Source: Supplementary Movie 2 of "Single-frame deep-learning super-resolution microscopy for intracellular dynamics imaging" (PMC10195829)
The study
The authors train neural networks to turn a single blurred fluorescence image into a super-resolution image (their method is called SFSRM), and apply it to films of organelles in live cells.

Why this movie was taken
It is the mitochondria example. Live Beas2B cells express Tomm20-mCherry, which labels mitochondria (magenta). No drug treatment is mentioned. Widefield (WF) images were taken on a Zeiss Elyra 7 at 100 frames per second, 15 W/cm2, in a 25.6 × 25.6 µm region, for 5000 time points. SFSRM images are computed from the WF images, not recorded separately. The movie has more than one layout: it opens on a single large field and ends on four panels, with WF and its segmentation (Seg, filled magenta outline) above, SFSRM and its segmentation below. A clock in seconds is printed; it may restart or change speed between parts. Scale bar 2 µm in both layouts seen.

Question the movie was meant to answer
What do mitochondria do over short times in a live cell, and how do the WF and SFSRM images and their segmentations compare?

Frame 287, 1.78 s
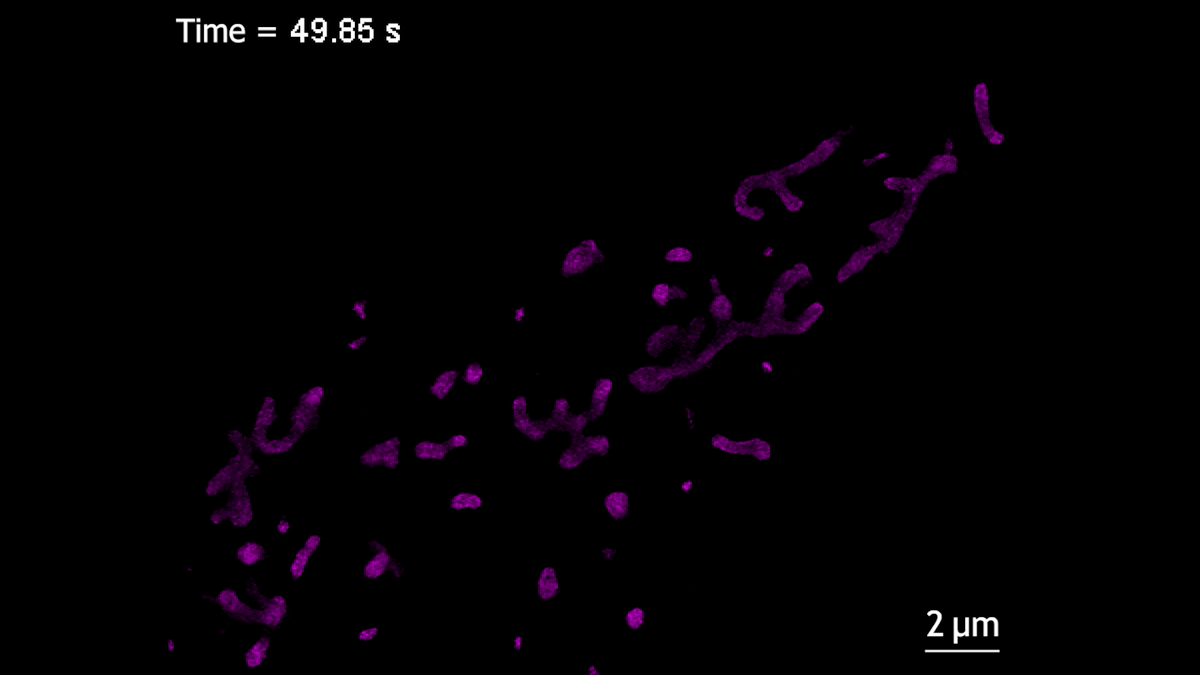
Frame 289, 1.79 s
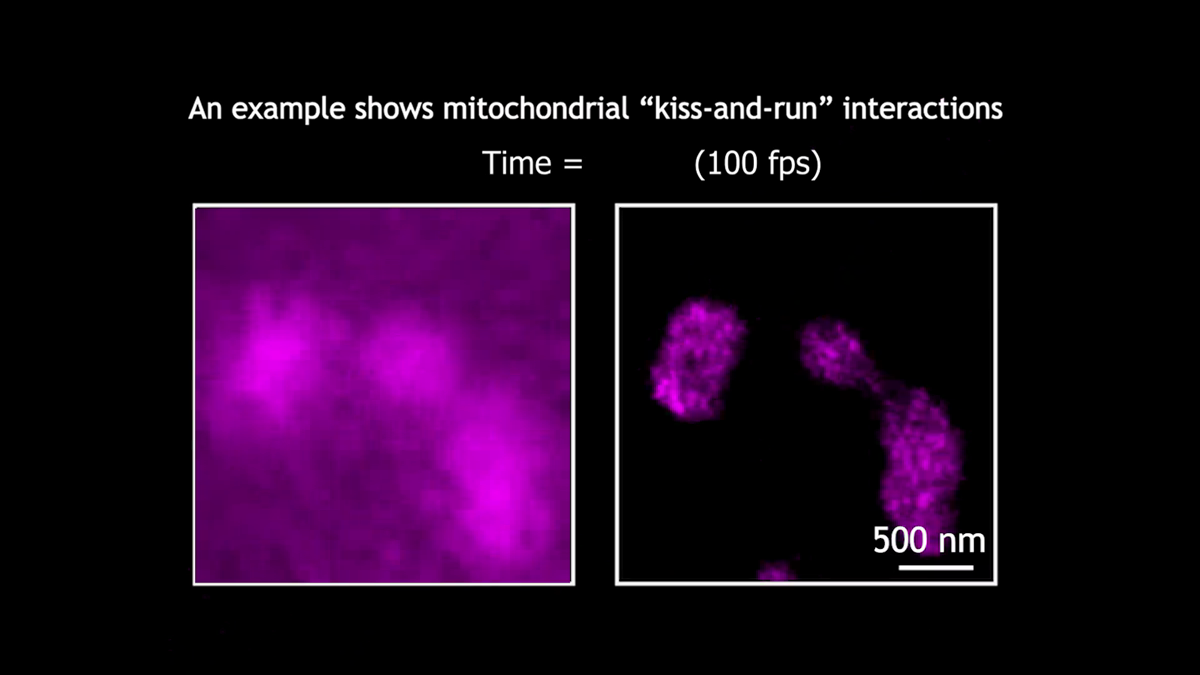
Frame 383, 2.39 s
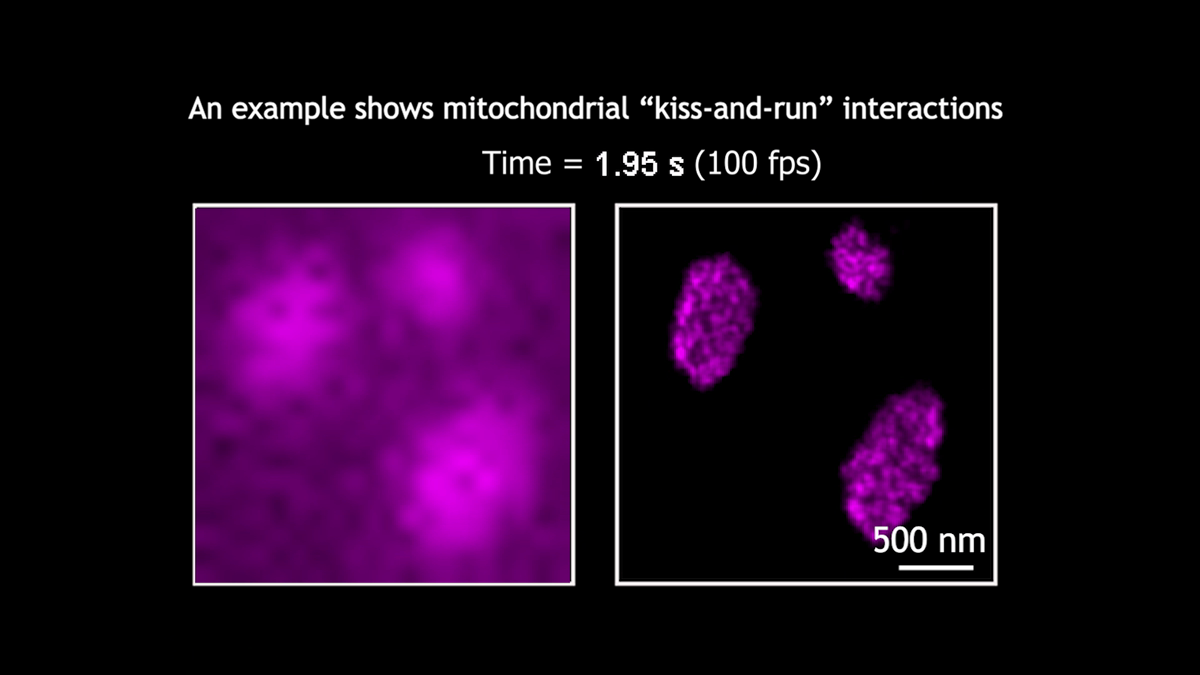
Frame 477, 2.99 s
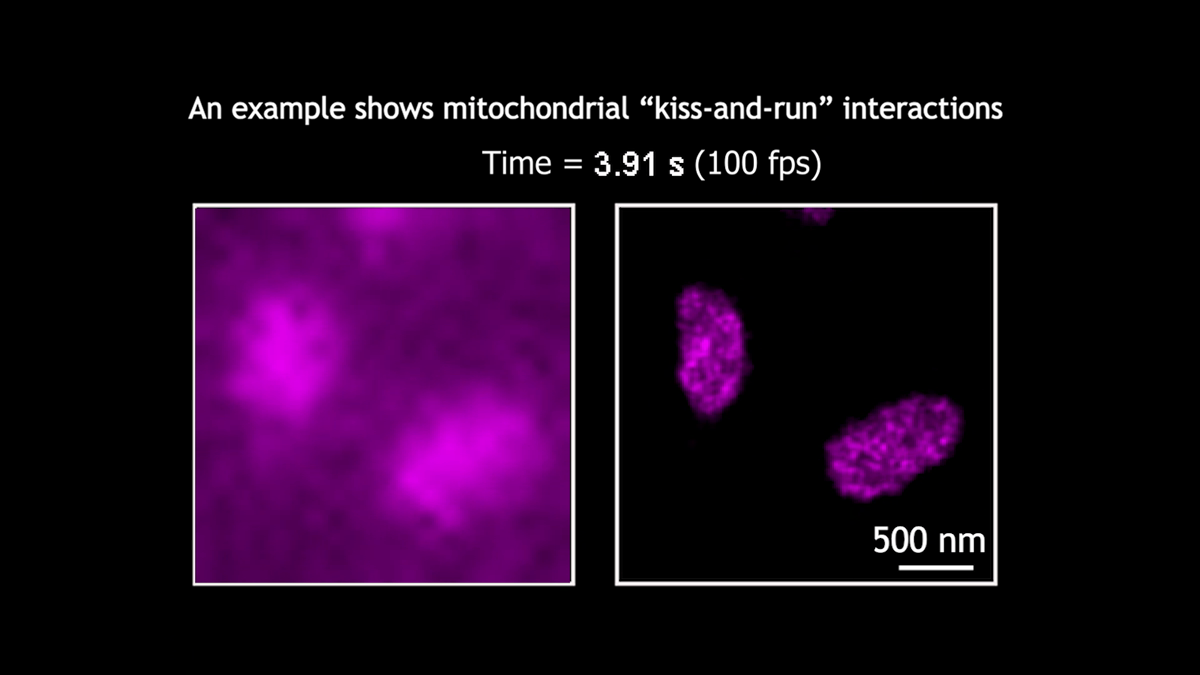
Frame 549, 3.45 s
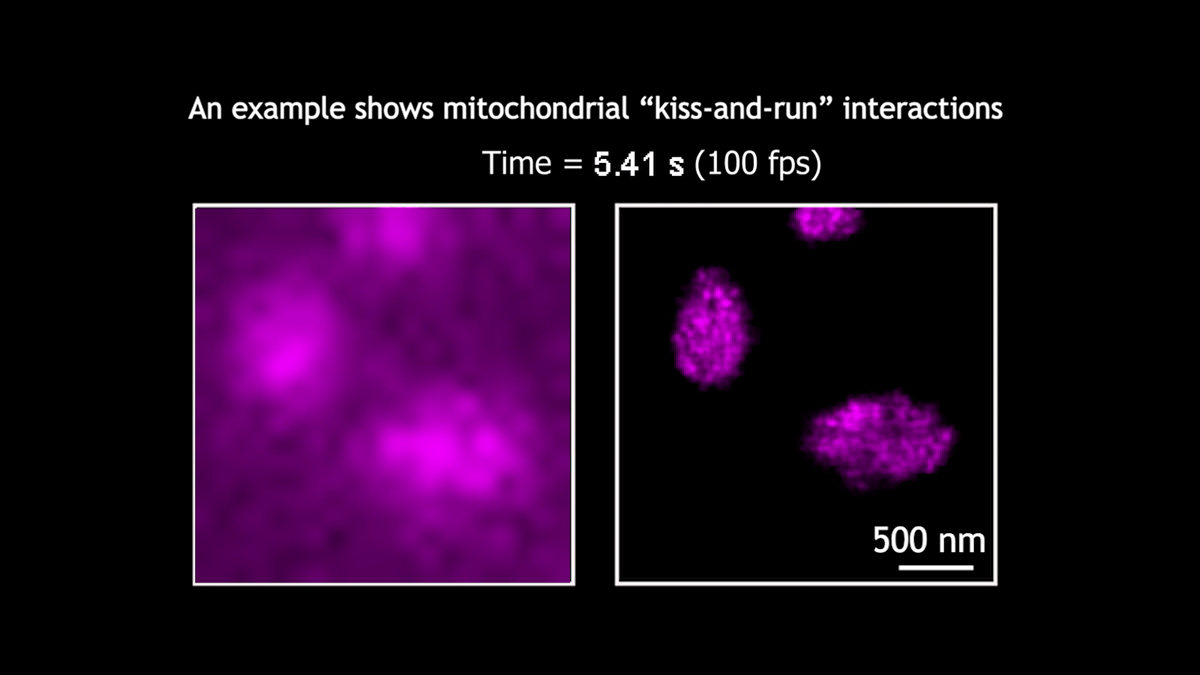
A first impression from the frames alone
One mitochondrion turns roughly 90-110° in about 5.4 s, mostly in one sense, while its centre shifts only about 0.3 µm. The notes describe this turning in pieces (about 40°, then 25°, then 30°, with small reversals). Over the whole clip the pieces add up to a largely one-way swing. The body lies steeply tilted at the start, diagonal near 1.6-2.5 s and almost horizontal by 5.07-5.41 s. The blurred WF spot changes elongation in the same direction, so SFSRM did not create the swing. Much of it happens after contact with the small mitochondrion ended, so recoil from the kiss cannot explain it all. Inference: a persistent torque, such as a motor pulling one end while the other is tethered, or an ER or actin attachment that rolls it. Random rotation and tilt out of the plane remain alternatives.

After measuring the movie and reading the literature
A short mitochondrion turns about 95 degrees
In about five seconds one short rod-shaped mitochondrion in a living cell turned through roughly 95 degrees, but in bouts with reversals, and one clip without any view of the cell's skeleton cannot tell a steady twist from irregular jostling.

What cannot be tested comes first: this clip has no cytoskeleton or ER label, drug or depth information, so the cause of the turn is open.

The turn itself is seen, in 1 of the 2 mitochondria whose axis could be followed in the close-up. The lower-right, longer mitochondrion begins steep and ends horizontal. I fitted three elliptical spots to the blurred widefield panel alone. The long axis turned clockwise by 95° net between averaged ends, while the centre moved 285 nm. SFSRM axes follow the same course, so the network did not invent it. The left neighbour changed by only 14°, excluding stage or whole-cell rotation. In synthetic clips a 97° turn came back as 91°, and a fixed rod gave a spurious 9.5°. The spot never became round and its brightness varied by 6%, so tilt is unlikely as the main cause, though its aspect ratio did fall from 1.59 to 1.41. Two thirds of the turn came after contact with the small mitochondrion ended, so recoil is not the answer.

Persistent torque is neither shown nor excluded. The trace is a staircase with reversals of 10-25°; ten of fifteen 0.33 s steps went clockwise, and mean square angle grew almost linearly with time. A random rotor with the measured short-time spread turns this far in 3-9% of clips. That counts mildly against chance, as does a drift of t = -2.25, but the clip was chosen after viewing. The least-moving point lies 200 nm toward one end, as an off-centre tether would give, yet about 10% of scrambled paths do as well.

Elsewhere in Movie 2, 1 of 11 short tracked mitochondria made a clear large swing, about 165° and apparently the opposite way, after a long plateau. That track is noisy. In Movie 7, 0 of 30 showed a clean turn. Plateaus in the neighbour and in the second rod argue against free random turning as a general rule. I favour irregular jostling of this one short mitochondrion at about 55%, with a directed pull as the main rival.

The source paper uses this trio for transient contacts. Fig. 4d shows only 0.09 s, and Supplementary Fig. 22 marks some early joins to this rod as artificial. No mitochondrial rotation appears in the passages read. Intermittent in-place turning is established for endosomes and nanorod cargo, and cytoskeletal control of mitochondrial orientation is known. What is left as new is one measured angle trace, without a mechanism.

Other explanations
Persistent or intermittent directed torque (a motor pulls one end, the other held): about 27%. FOR: drift t = -2.25, mean change close to rms at long lag; least-moving point about 200 nm from the centre toward the upper/right end (rms 89 nm against 123 nm at the centre); sideways centre motion coupled to turning (r = 0.40-0.67), unlike the left control (r = -0.17 to -0.26). AGAINST: about 10% of rotated or reflected centre paths give as good a pivot; it fades after 3.3 s (93 against 96 nm); reversals.
Rolling or dragging by an ER tubule, actin or a sideways-moving microtubule: about 12%, untested and not separable here. The paper reports a microtubule whose transverse position varies over about 600 nm.
Tilt through the focal plane as the main cause: about 4%. Smoothed WF aspect ratio never falls below 1.37 and integrated intensity varies 6%, whereas end-on passage should make the spot nearly round. AGAINST this exclusion: aspect ratio does fall from 1.59 to 1.41; no z data.
Recoil from the kiss: about 1% for the whole turn; 64° of 95° came after about 1.2 s. The authors label some early small-to-rod joins artificial.
Network or fitting artefact: about 1%; WF and SFSRM agree and synthetic tests bound the error.

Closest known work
Nearest opened for mitochondria: PMC10008531 (Sci Rep 2023), alignment with microtubules (lost in nocodazole) and shape fluctuations in Xenopus melanocytes. Same: cytoskeletal control of mitochondrial orientation. Differs: static co-orientation and curvature fluctuations; the passages I read gave no whole-body turn of one short mitochondrion.
Nearest opened for the motion: PMC11304332 (Adv Sci 2024), intermittent, serially correlated 3D turns of endosomes, altered by a dynein inhibitor. Differs: endosomes read out by gold nanorods.
PMC5638882 (opened; Nat Commun 2017): a nanorod-carrying vesicle makes a big turn during a pause of about 0.8 s. Differs: vesicle, 5D tracking.
PMC8975811 (opened; 100 Hz ROCS): passages returned contained no mitochondrial rotation.
PMC4895713 (not opened, abstract): ATP-dependent active diffusion of peroxisomes and lipid droplets; fungus, translation.
PMC6013701 (not opened, abstract): rod-like mitochondria tracked in transport; length changes.
PMC9767927 (not opened, abstract): kinesin-coated nanorods yaw unidirectionally in vitro.
Left as new: only a measured 5.4 s widefield angle trace of one short mitochondrion, with no mechanism.

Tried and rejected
Locating the close-up in the full field to follow the rod before and after: best match (0.83, frame 159) straddled the WF/SFSRM wipe and did not persist, so it was rejected; the rod's history outside the clip is unknown. One script timed out without output and one failed for a missing library. Off-centre pivot: suggestive, not significant. Several apparent large turns of short mitochondria were rejected on viewing because they were splitting, joining or nearly round. The second rod is imperfect: lag-one angle rms is 23°, single steps reach 60° (so its unwrapped sense rests on the images), and its position trace sticks at 40-46 s. Movie 7's two largest cases are a bent mitochondrion straightening and a tiny flickering spot; its 0.31 s sampling and small field scale could miss turns of the smallest mitochondria, and no synthetic check was run there. Handedness bias: not testable with two cases.

